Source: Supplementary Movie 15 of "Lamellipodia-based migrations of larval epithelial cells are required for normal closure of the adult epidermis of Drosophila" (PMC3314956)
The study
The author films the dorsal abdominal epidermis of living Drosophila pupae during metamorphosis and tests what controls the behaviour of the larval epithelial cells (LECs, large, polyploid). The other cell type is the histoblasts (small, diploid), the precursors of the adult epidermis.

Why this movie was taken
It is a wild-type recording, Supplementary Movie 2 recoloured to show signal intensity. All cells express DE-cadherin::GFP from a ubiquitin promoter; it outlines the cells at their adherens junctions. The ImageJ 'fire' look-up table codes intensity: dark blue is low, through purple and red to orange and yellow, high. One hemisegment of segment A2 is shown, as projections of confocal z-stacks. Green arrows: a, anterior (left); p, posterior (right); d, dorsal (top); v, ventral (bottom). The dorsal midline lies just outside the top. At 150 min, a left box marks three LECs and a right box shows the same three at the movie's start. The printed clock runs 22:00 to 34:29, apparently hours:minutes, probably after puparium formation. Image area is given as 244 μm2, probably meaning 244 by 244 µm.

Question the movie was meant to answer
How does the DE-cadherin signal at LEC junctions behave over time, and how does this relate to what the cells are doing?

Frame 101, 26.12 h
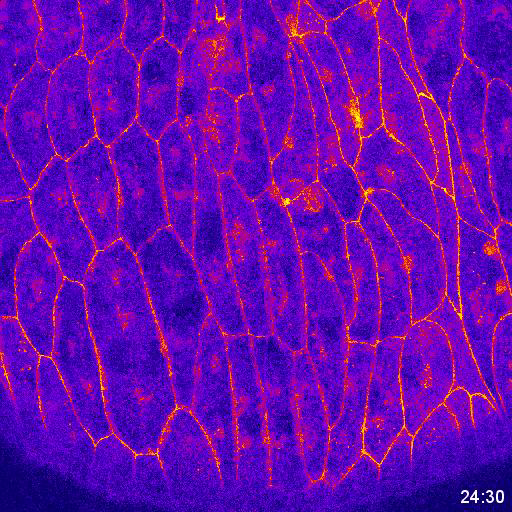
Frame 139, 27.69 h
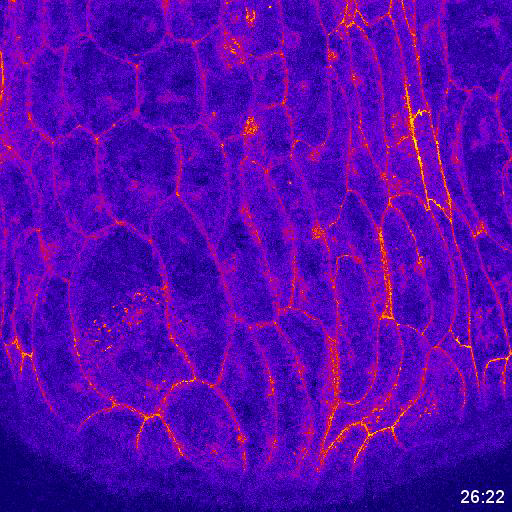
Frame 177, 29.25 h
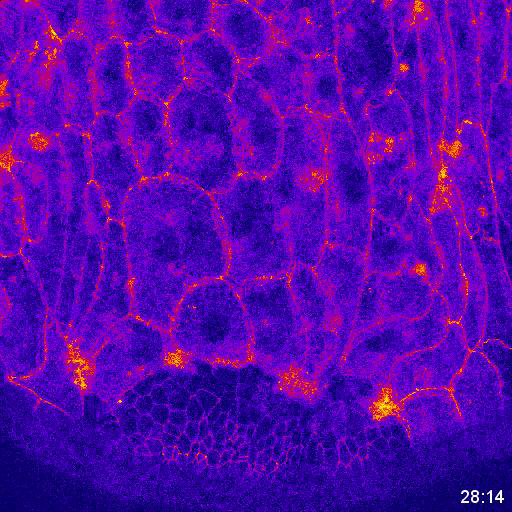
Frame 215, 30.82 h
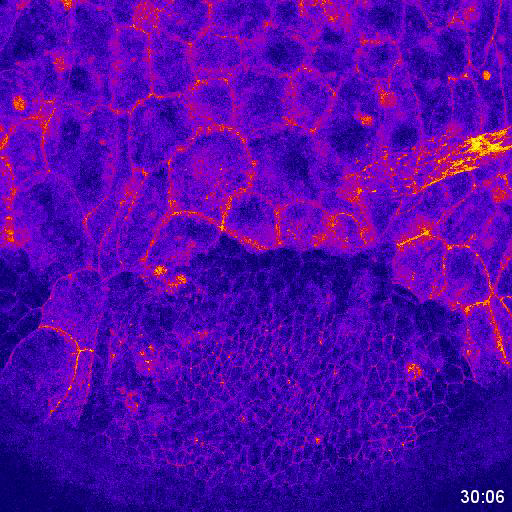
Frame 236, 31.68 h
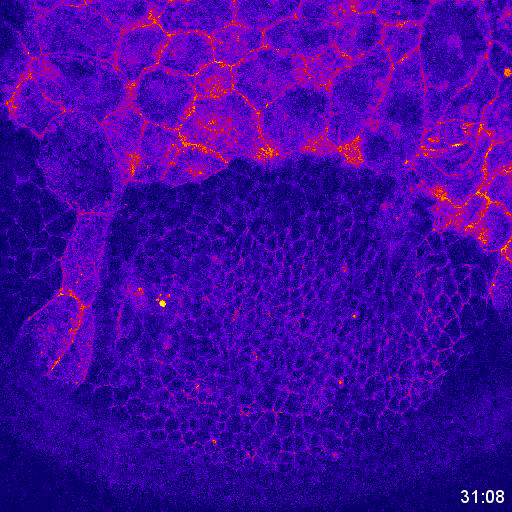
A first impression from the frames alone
LEC junctions broaden into diffuse, partly double bands as the cells spread and move. Frames: the single thin lines at 24:39 become wider, fuzzy bands by 26:22-27:12, and some look like two parallel tracks. Other thin junctions in the same field remain sharp, so uniform defocus is not a full explanation. Inference: cadherin may be redistributed over a tilted or overlapping contact, a deeper lateral belt or two separated membranes, so peak brightness could fall without the same loss of protein. This is a different reading from simple removal.

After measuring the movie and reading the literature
Some cell contacts broaden as larval cells spread
In one fly pupa, some of the adhesion-protein lines between large larval skin cells become wider and fuzzier as the cells spread, so line brightness alone is a poor guide to how much signal remains, but this happened clearly in only 4 of 10 contacts that were followed.

Larval epithelial cells of the pupal abdomen flatten, widen and then crawl. The reader saw their cadherin-marked borders turn from thin lines into fuzzy, partly double bands. I recovered intensity from the colours and measured border profiles, using the printed clock because two stretches are stills.

The decisive tests cannot be run: the file holds projections, with no z-sections. The one directional test available went against a simple migration-overlap account: borders facing the direction of travel are not measurably wider than those parallel to it.

Broadening is real in some contacts, not all. Of ten followed from about 24:39 to about 27:00, four widened more than 1.2-fold and three not at all; the median was 1.17. The clearest, on the large anterior cell, went from 2.3 um at 22 h to 4.4 um by about 27:20. Its cross-sections were double in 17% of places at most. Some other parallel lines look like very narrow cells. Dimming and noise added to early frames do not widen lines. Pooled segments suggest a 1.41-fold widening in the centre and 1.33-fold posteriorly since 22 h, but the pool changes membership as cells spread and die.

The proposal that peak brightness falls without equal loss of signal holds narrowly. Peak fell while summed signal stayed within 15% in three of ten contacts, and with widening in two. Summed signal fell in two and rose in five; peak rose in three. The summed ratio exceeded the peak ratio in all ten, but nearby vesicles and patches add to the sum. The clear contact had already lost about 30% of summed signal before 24:39, and pooled posterior contacts lost 28%. Loss, or bleaching, therefore contributes; redistribution does not replace it.

A tilted, overlapping contact remains the best single explanation where broadening occurs, at about even odds. The author shows that protrusions include the junctions, that cells overlap like roof tiles, and that one boundary sits at different positions in top and bottom slices (Fig. 2B). Local depth, a deeper lateral belt and nearby vesicles are not excluded.

All seven figures were opened. Supplementary Figure 4 and Fig. 6D, E judge cadherin by line scans; I found no width or summed value. In amnioserosa, local cadherin falls while total per contact rises. What is left is a modest measurement caution from one pupa, not a mechanism. Summing z-sections of identified contacts would settle it.

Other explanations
1. Local depth, defocus or scatter, 0.25. Area-conserving, and posterior contacts also broaden 1.33-fold in the pool, so a tissue-wide optical component is not excluded; unequal widening among neighbouring contacts (1.01-1.60) argues against a purely uniform one.
2. Real cadherin loss or bleaching, as a co-factor: likely. J1 area falls about 30% before 24:39, posterior area falls 28%, L1 and A lose 17% and 29% later. It cannot alone cause widening. Loss and bleaching cannot be separated here.
3. Deeper lateral belt, or cadherin in nearby membrane or vesicles, 0.15. Fits the area gains in B, M1, L6; a vesicle field lies beside M1 and J1.
4. Two separated membranes, 0.02. Author reports cells never lose contact; some parallel lines look like very narrow cells.
5. Motion during the stack: at most about 1.7 px by estimate from a check positions and the 150-180 s interval; too small for J1, though it could contribute to the smaller changes.
6. Segment selection in the pooled analysis: likely inflates it, because the pool gave 1.41 and followed contacts 1.17 (different baselines).

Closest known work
PMC3314956 (opened, source) is nearest: same cells, overlap and tilted boundary, lower junctional DE-cadherin by line scans. Left as new: only that some contacts in its movie widen, and that summed and peak signal then part.
PMC3817131 (opened, passages): spreading amnioserosa; local DE-cadherin falls about 50% while total per contact rises about 1.5-1.8-fold in 3D. Same principle; there the dilution is along lengthening contacts with reduced belt height.
PMC7132776 (opened, passages): same LECs, outlines overlap between cells, measures junctional Sqh::GFP in sum projections; no DE-cadherin width found.
PMC13199287 (abstract only): spreading follicle cells reorganise E-cadherin into spot junctions; different pattern.

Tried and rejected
My first version said central contacts in general lose peak but keep summed signal. Following ten contacts did not support it: 3 of 10 did so, 2 with widening, so it was dropped. Also dropped: a central-versus-posterior difference in broadening, since proportional widening is similar (1.41 v 1.33); posterior contacts were not followed singly because their identity was unsure from a check. Directional roof-tile signature: not significant. General double tracks: at most 17% of J1 sections. Low contrast as cause of width: rejected. Clipping or inversion as sole cause for J1: red-only gives the same trend.
Weaknesses: one pupa; hand-set end points, chosen for being traceable; only J1 and B have a 22 h baseline; short or unlike stretches compared in M1 and M3 (M3 lengthens greatly); vesicles and bright patches enter area; 1.2 and 15% cut-offs chosen by me.

